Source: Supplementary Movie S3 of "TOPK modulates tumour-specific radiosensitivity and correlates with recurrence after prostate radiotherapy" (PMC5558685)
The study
The authors deplete TOPK, a Ser/Thr kinase of the MAP kinase kinase family, with siRNA in human cancer cell lines, expose the cells to ionising radiation, and study survival, cell cycle progression and the fate of single cells.

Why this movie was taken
It is one of four movies accompanying the live-cell fate analysis. Human colorectal cancer HCT116 cells stably expressing H2B-mCherry (a histone fusion marking chromatin) were transfected with non-targeting control siRNA or TOPK siRNA and, 72 h later, given 4 Gy. They were then imaged every 30 min for 48 h at 37 °C and 5% CO2. Which siRNA this movie shows is not stated in the available text. Two panels show the same field: left, phase contrast; right, fluorescence shown in greyscale, taken to be H2B-mCherry. No clock is printed, and the file may repeat frames or cover only part of the recording. Scale bar 50 µm in each panel.

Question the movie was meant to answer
What happens to an individual cell, its chromatin and any descendants in interphase and mitosis after irradiation?

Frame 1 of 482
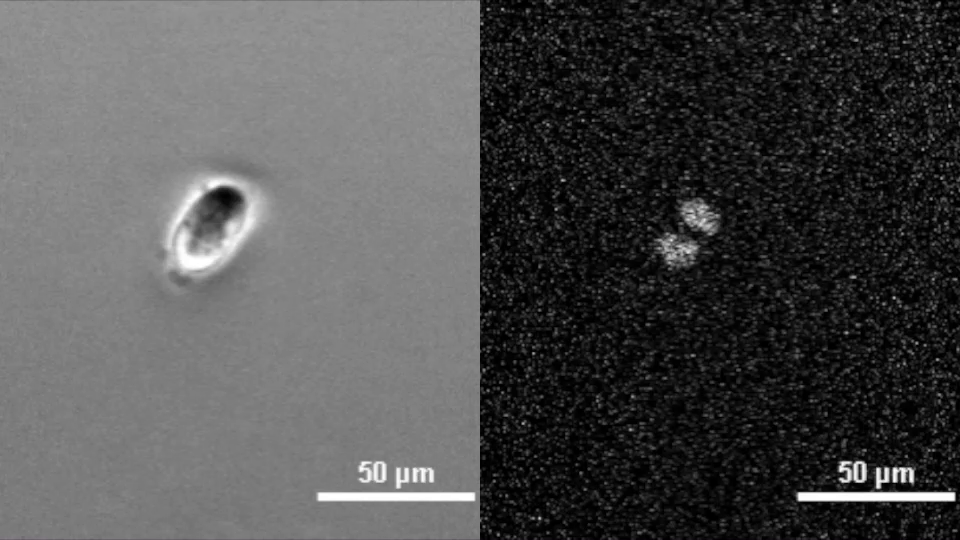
The system is one or two isolated HCT116 colorectal cancer cells, with H2B-mCherry in the nucleosomes reporting where the chromatin is and how compact it is, and phase contrast reporting cell shape and adhesion. Normally such a cell duplicates its DNA, rounds up, segregates its chromosomes, cleaves and respreads. From other work, 4 Gy causes many DNA double-strand breaks. ATM/ATR and Chk1/Chk2 signalling then delays mitotic entry, and p53, wild-type in HCT116, can sustain arrest through p21. Cells that divide with unrepaired breaks risk lagging chromosomes, micronuclei, failed cytokinesis or death. TOPK is itself active in mitosis and has been linked to cytokinesis, so the experiment asks whether losing it changes these outcomes; which siRNA was used here is unknown.

At the start, the chromatin forms two separate, similar masses, each about 12 µm across, inside one compact, phase-bright oval about 30 µm long. Their rounded, diffuse form suggests interphase nuclei rather than a metaphase plate or condensed anaphase sets. They are probably sister nuclei from a recent division, in daughters still pressed together and barely spread. With no clear boundary between them, a binucleate cell remains possible. The H2B signal is too close to noise to judge fine chromatin damage.

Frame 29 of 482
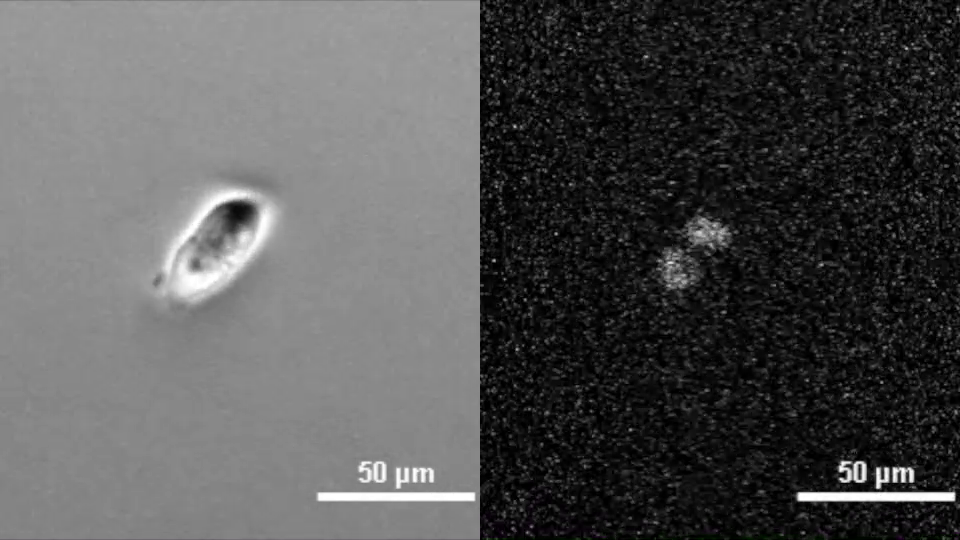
The cell or pair stays in interphase and lengthens modestly, with no sign of mitotic entry or death. The phase-bright body narrows toward its lower end and extends by several micrometres, consistent with early adhesion and spreading driven by actin protrusion, but its strong halo shows it is still thick and poorly flattened. Small knobs appear at one end or the other and do not persist; they could be short-lived blebs or protrusions, or loose debris, and are not evidence of apoptosis.

The two H2B masses remain separate, rounded and similar in size, and move apart from about 13 to 16 µm between centres as the body stretches. They neither condense into chromosomes nor fragment. Each mass dims by about 15% at its peak while its summed signal stays the same, so the nuclei are probably widening, by decondensing or flattening with the cell, rather than bleaching. Checkpoint signalling may be active, but a recently divided cell would be in interphase anyway, so arrest cannot be inferred yet. Whether these are daughters or one binucleate cell remains unresolved.

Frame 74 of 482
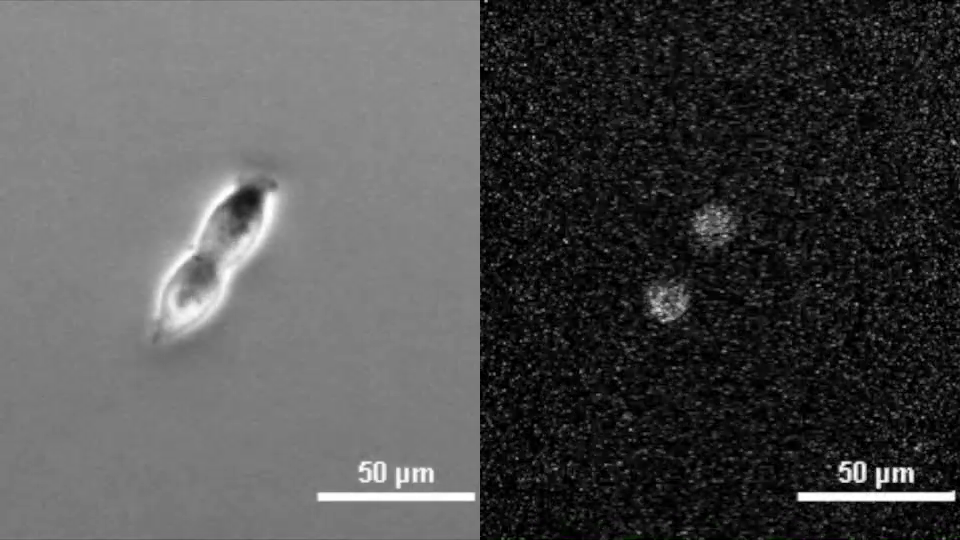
The two halves now look like a pair of sister cells pulling apart at their shared contact, each with its own nucleus. The phase-bright body lengthens to nearly 60 µm, and a shallow waist deepens into a clear notch between the nuclei. The H2B masses drift apart slowly at first, then quickly near the end, from about 15 to 28 µm between centres. This favours two daughters over the binucleate cell I left open, although continuous cytoplasm or an unsevered midbody bridge cannot be excluded.

This is probably not a fresh anaphase, because the chromatin was already in two rounded, diffuse masses and never formed a plate or condensed sets. More likely, actin protrusion and traction at the opposite tips, where small processes come and go, stretch the pair while their junction still holds. The nuclei look rounder and perhaps slightly larger, as expected in early interphase, with no resolvable fragments, micronuclei or chromatin bridge. Damage signalling and arrest remain unreported by these markers.

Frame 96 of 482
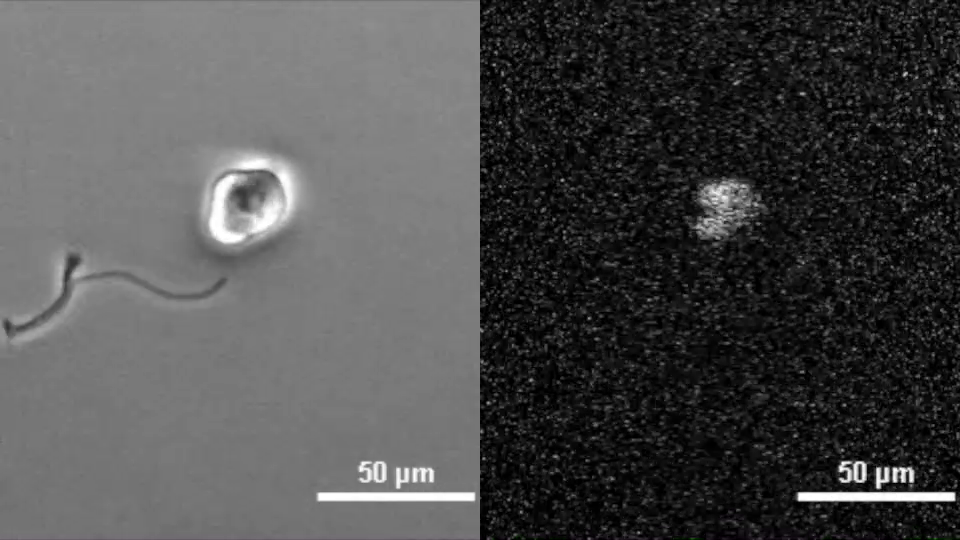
One of the pair enters mitosis and divides, while its sister stays in interphase. The lower cell draws in its tip and becomes a phase-bright sphere, probably through cortical actomyosin tension and loss of adhesion, as its H2B shrinks and its peak brightens about 1.5-fold with chromosome condensation (frames 79–81). By frame 84 it has cleaved into two small bodies, each with a compact H2B set. The sets carry similar summed signals, about 46:54, which fits telophase after roughly even segregation rather than apoptotic fragmentation, though no metaphase plate or moving anaphase was caught. The upper cell also retracts, but its chromatin stays large and diffuse.

This asynchrony confirms two separate cells. Just before mitosis the two nuclei carried equal summed H2B, so the sister had probably replicated its DNA as well and may be held in G2; both were then later in interphase than I suggested. If the file spans 48 h, this division comes about 8 h after imaging began. Damage signalling evidently did not block this mitosis permanently.

The newborn cells then press against the upper cell in one compact cluster, with overlapping H2B masses. Cell-cell adhesion is likely, but regression of the cleavage cannot be excluded.

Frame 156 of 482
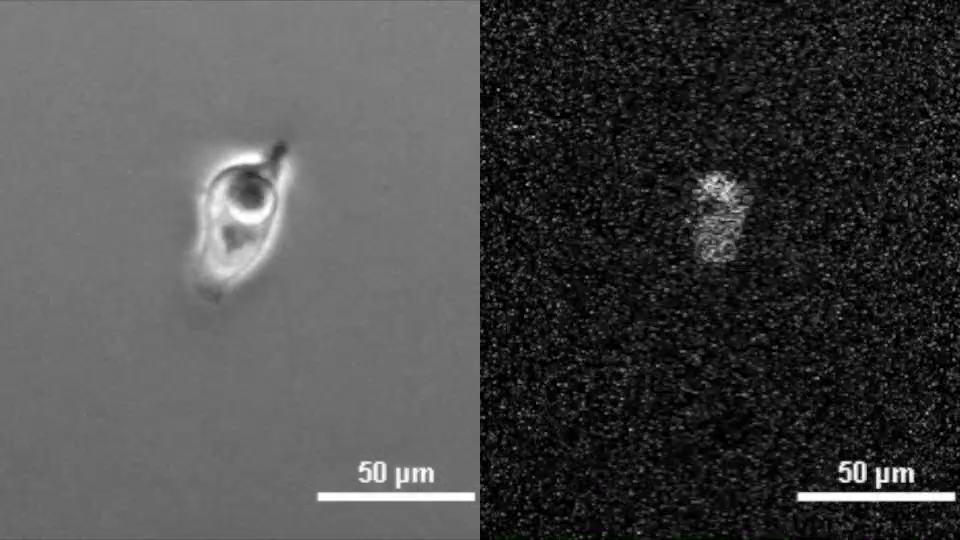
The cluster slowly reattaches, and one cell ends up round on top of, or inside, a spreading neighbour. The outer cell sends a thin margin downward and a narrow process upward, probably by actin protrusion and new adhesion. Near its upper end a sharply outlined round body of about 15 µm emerges. H2B lies both at this body and over the darker, nucleus-like region below, so the body is probably a cell rather than just a vacuole. Simple stacking or entosis, in which one cell invades another, would look alike here; in other epithelial cells, entosis can follow directly from mitosis [PMC5505699].

The chromatin at first fits the three nuclei a completed division predicts: between about frames 99 and 109 two small, bright masses lie beside a larger, dimmer one. They then crowd into two parallel columns, probably the two daughter nuclei stacked beside their sister, and finally into a compact upper mass joined to a broad lower one as the cluster turns. Overlap of three nuclei explains this sequence without regression of the cleavage, though regression is not excluded. No resolvable H2B fragmentation supports death, and damage remains unreported.

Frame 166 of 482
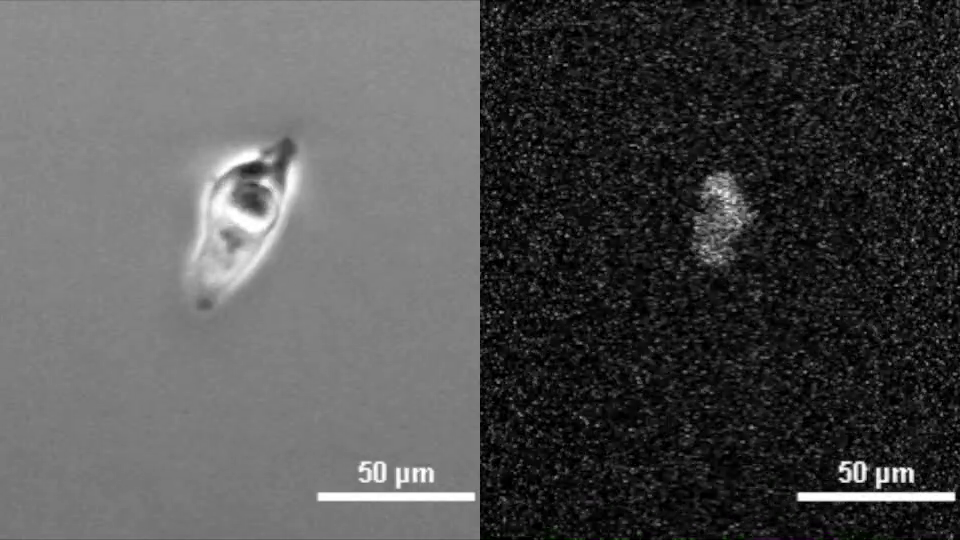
The outer cell keeps spreading while the round body stays held near its upper end. Its lower end narrows and reaches slightly further, and its upper process thickens, consistent with actin-driven protrusion and new adhesions pulling from opposite tips. If the file spans 48 h, this took about an hour.

The round body keeps its sharp outline and its size of about 15 µm, so it is neither spreading with its neighbour nor visibly breaking down. Its persistence makes a brief overlap less likely, but stacking and entosis still look alike here.

The H2B signal remains a smaller, brighter upper mass over the body and a broader, dimmer one below, joined along one side into a curve whose notch opens and then blurs. This could be overlapping nuclei, or a host nucleus bent around an internalised cell; the noise prevents a choice. No mitotic condensation or scattered fragmentation is resolved, so the cells probably remain in interphase, and the nuclear count stays unsettled.

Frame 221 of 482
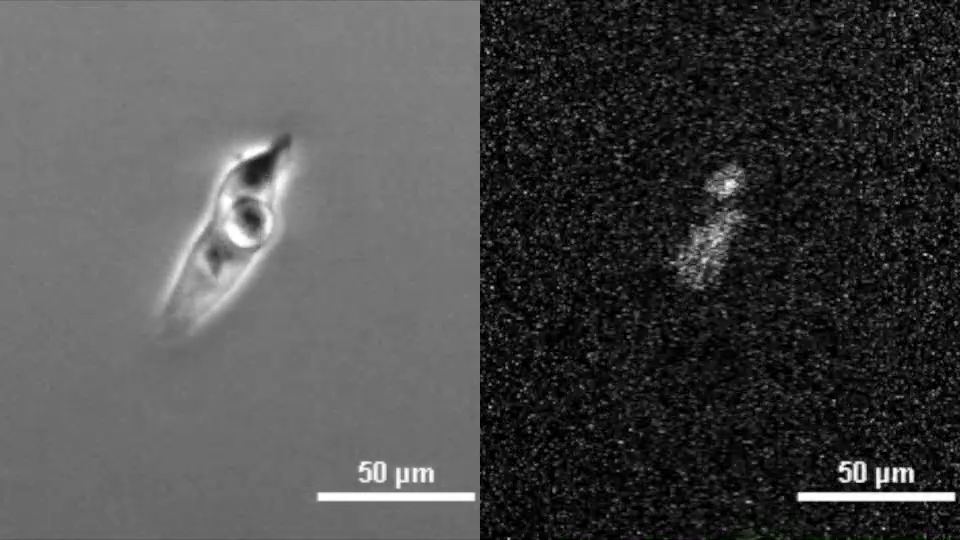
The chromatin begins to look like three units as the cluster stretches, which fits the earlier mitosis yielding two daughters beside their sister. At first the curved H2B mass separates into a compact, brighter upper mass lying over the round body and a broader, dimmer lower nucleus. The round body then slides several micrometres toward the lower nucleus. Part of the H2B seems to travel with it, extending the lower mass upward, while a small compact mass stays behind in the dark wedge near the upper process.

This makes the cleavage regression I raised earlier less likely, though a lobed or fragmenting nucleus at this noise level could look similar. The body's mobility inside an intact outline suits a poorly attached or engulfed cell, but a vacuole passing over chromatin remains possible.

The enclosing cell or cells lengthen from about 60 to 75 µm, probably through actin protrusion and traction at opposite tips. No new mitosis or clear death is visible over roughly 5 h, if the file spans 48 h.

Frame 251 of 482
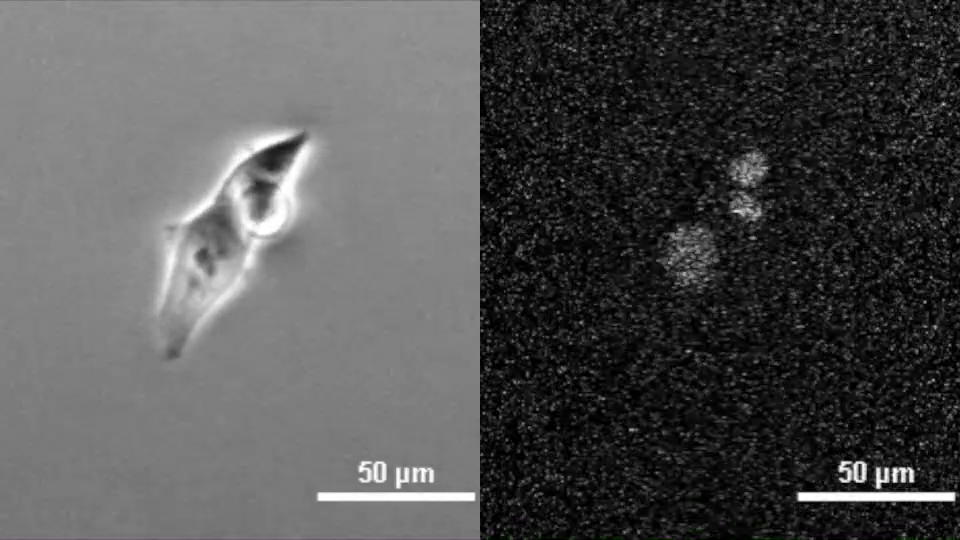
The cluster now resolves into three nuclei, as expected if the earlier mitosis produced two daughters beside their undivided sister. Early on, the H2B trailing from the lower nucleus joins the upper group, and from then on two masses of about 10-12 µm stay next to each other, apart from a rounder one of about 18 µm. The small pair are probably the daughters, one in the dark wedge and one over the round body, which makes regressed cleavage unlikely. One cell with a split nucleus remains possible.

The large nucleus, with dark nucleolus-like spots, probably belongs to the undivided sister. Its summed H2B about equals that of the two small nuclei together, which fits a nucleus that kept its replicated DNA, as in a G2 delay, though H2B is only an indirect measure of DNA and cell flattening also enlarges a nucleus. The two small nuclei are not equal: the one in the wedge carries roughly 1.5 times the signal of the other, from unequal synthesis, unequal segregation or measurement error.

The round body shifts to the cluster's flank and bulges beyond it, favouring a poorly spread daughter over deep engulfment, though a vacuole or bleb on that daughter is possible. The lower cell broadens and tapers to a foot, probably through new adhesions. No further mitosis or death is visible.

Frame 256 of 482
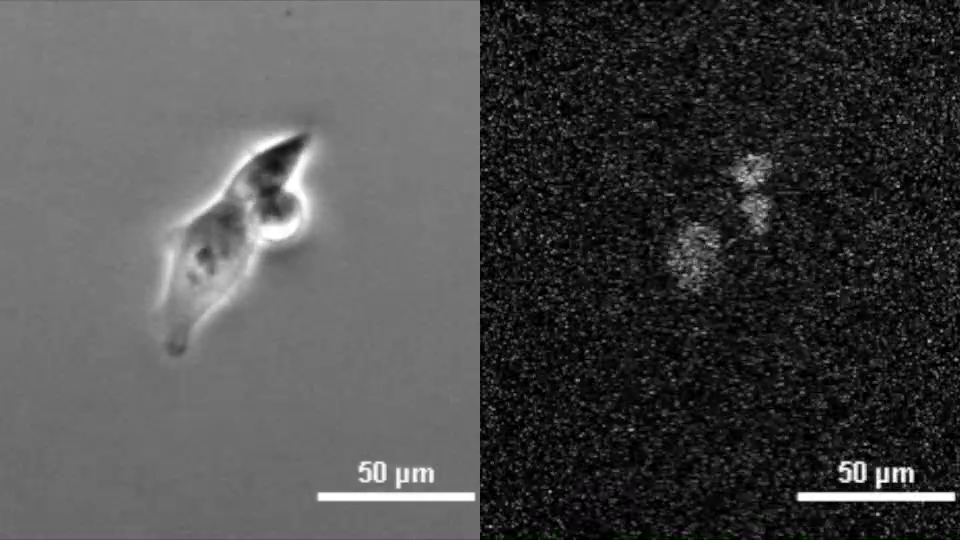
The rounded daughter moves outward from the cluster and appears to carry its own nucleus. The round body shifts about 5 µm toward the flank in two steps, and the lower small H2B mass moves about 4 µm the same way, staying over it, while the other small mass remains in the dark wedge. This shared movement strengthens the case for a nucleated cell over an empty vacuole or bleb, and a deepening notch between body and wedge argues further against full engulfment.

Weak attachment to the dish probably lets the body swing about while cell-cell contact still holds it: its bright rim shows it remains thick, although its interior darkens. Active protrusion or a pull from its neighbours could also move it, and a lasting cytoplasmic bridge between the daughters cannot be excluded.

The undivided sister stays spread, with its large H2B mass diffuse and nearly in place. No chromatin condensation, clear fragmentation or new division is visible, so all three nuclei are probably in interphase.

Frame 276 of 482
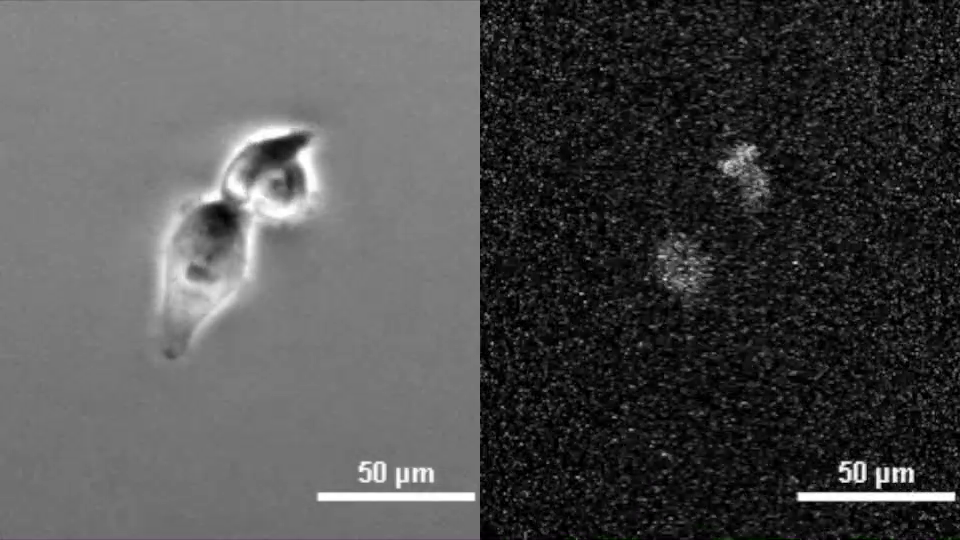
The two daughters draw together and away from their undivided sister, so the cluster now looks like a tight pair joined to one larger cell by a narrow waist. The waist pinches in, the sister's large nucleus shifts about 5 µm toward its foot, and the gap between it and the nearer daughter's H2B grows from about 24 to 34 µm. Opposing actomyosin contraction and traction probably strain a cell-cell contact that still holds.

The rounded daughter swings up against the wedge-shaped one, which bows over it like a cap. Its dark, nucleolus-like spot becomes clear and its H2B moves with it, strengthening the case for a nucleated cell. Its smooth outline then loosens into a broader rim with faint processes at the flank, suggesting early spreading, although blebbing is possible.

The daughters' H2B masses merge into one oblique patch, probably by overlap: both cell bodies remain distinguishable, so nuclear fusion need not be invoked. Capping could resemble early engulfment. No mitotic condensation or clear death is visible.

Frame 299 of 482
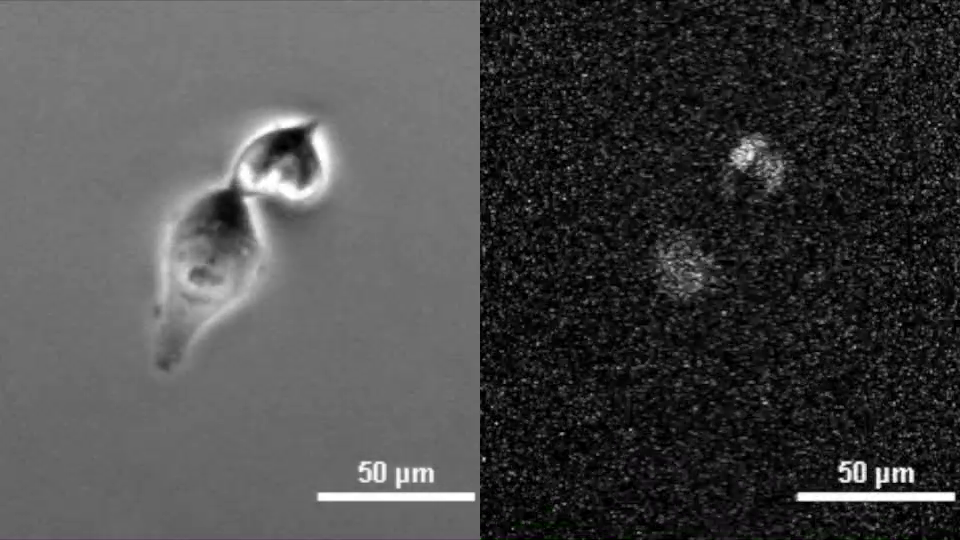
The two daughters pack into a more compact body while their undivided sister spreads, so adhesion now differs between them. The faint processes I read as early spreading of the rounded daughter disappear, and that reading now looks wrong. Its outline stays visible for most of the interval, then is abruptly lost near the end as the pair's lower side retracts about 5 µm and a bright cleft opens, probably through actomyosin contraction and weak attachment. The pointed tip briefly lengthens, then shortens.

The daughters' two H2B masses turn from oblique toward side by side, still about 10 µm apart, suggesting that the pair rotates. Two masses within one outline could mean tight overlap, partial engulfment or regression through a persisting cytoplasmic bridge. A fainter H2B patch below them is too close to noise to call a micronucleus.

The sister's foot advances about 5 µm around a nearly stationary, diffuse nucleus, and its contact with the pair thins to a narrow neck. No mitotic condensation or clear death is visible.

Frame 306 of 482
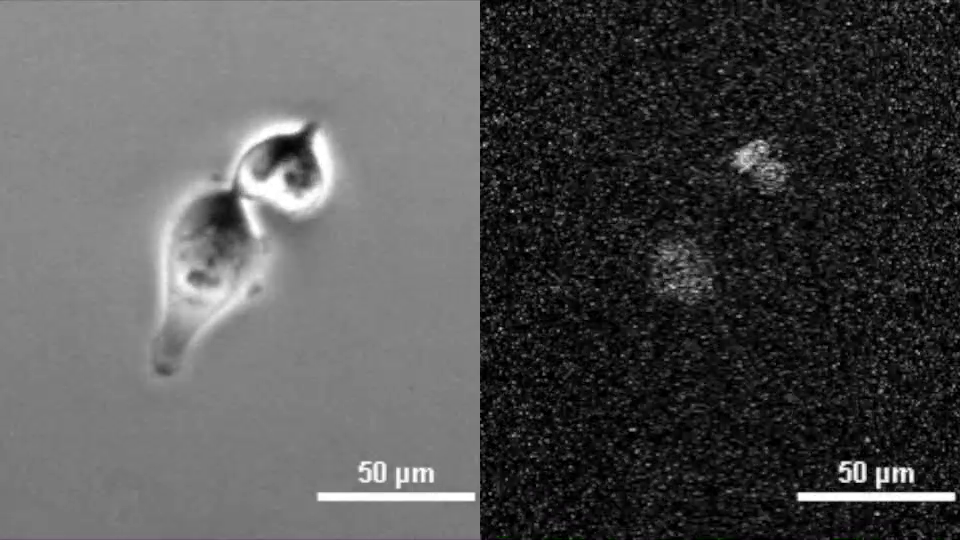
The system barely changes: the two daughters stay packed together while their undivided sister remains spread, with a thin neck still joining them. Within the compact pair, the H2B separates a little more clearly into two masses, still about 10 µm apart. One lies in the dark wedge; the other coincides with a dark, nucleolus-like spot that becomes distinct again. This continuity favours two interphase nuclei, probably those of the two daughters, over a single lobed or fragmenting nucleus. It cannot tell tight overlap from partial engulfment or a shared cytoplasm. The fainter H2B patch I noted below them does not persist, so it gives no support for a micronucleus.

The sister's foot narrows slightly into a stalk and a small knob appears on its flank, probably minor actin-driven edge remodelling, though the knob could be debris. Its large H2B mass stays diffuse and nearly stationary. Nothing suggests mitotic entry or death, but so short an interval cannot establish checkpoint arrest.

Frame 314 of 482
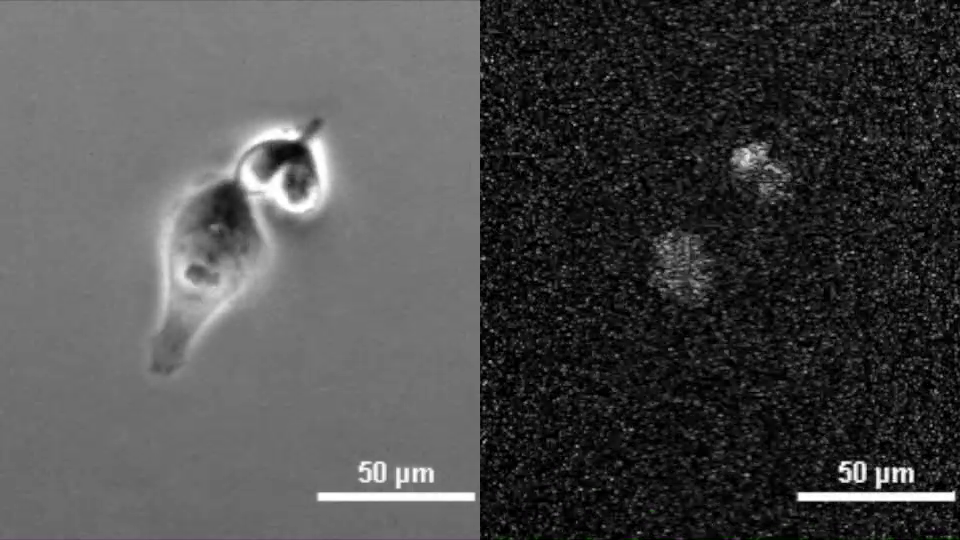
The two daughters become easier to tell apart as a bright cleft cuts deeper between the wedge-shaped cell and its rounded partner, whose outline and dark nucleolus-like spot sharpen. Each lobe still carries one H2B mass, about 10 µm apart, which favours two separate cells over tight engulfment, although a cytoplasmic bridge in the remaining contact cannot be excluded. Cortical contraction probably drives this rounding. The pair's tapered tip narrows into a thin, rod-like process a few micrometres further out, either an actin-based protrusion or a retraction fibre left as the cell body pulls in around a fixed adhesion.

The undivided sister stays spread and fills out slightly on the flank facing the pair, while the small knob there disappears. The neck still holds.

The rounded daughter's H2B looks dimmer at the end, but at this noise level that may be focus. No chromatin condensation, fragmentation or sustained blebbing indicates mitosis or apoptosis.

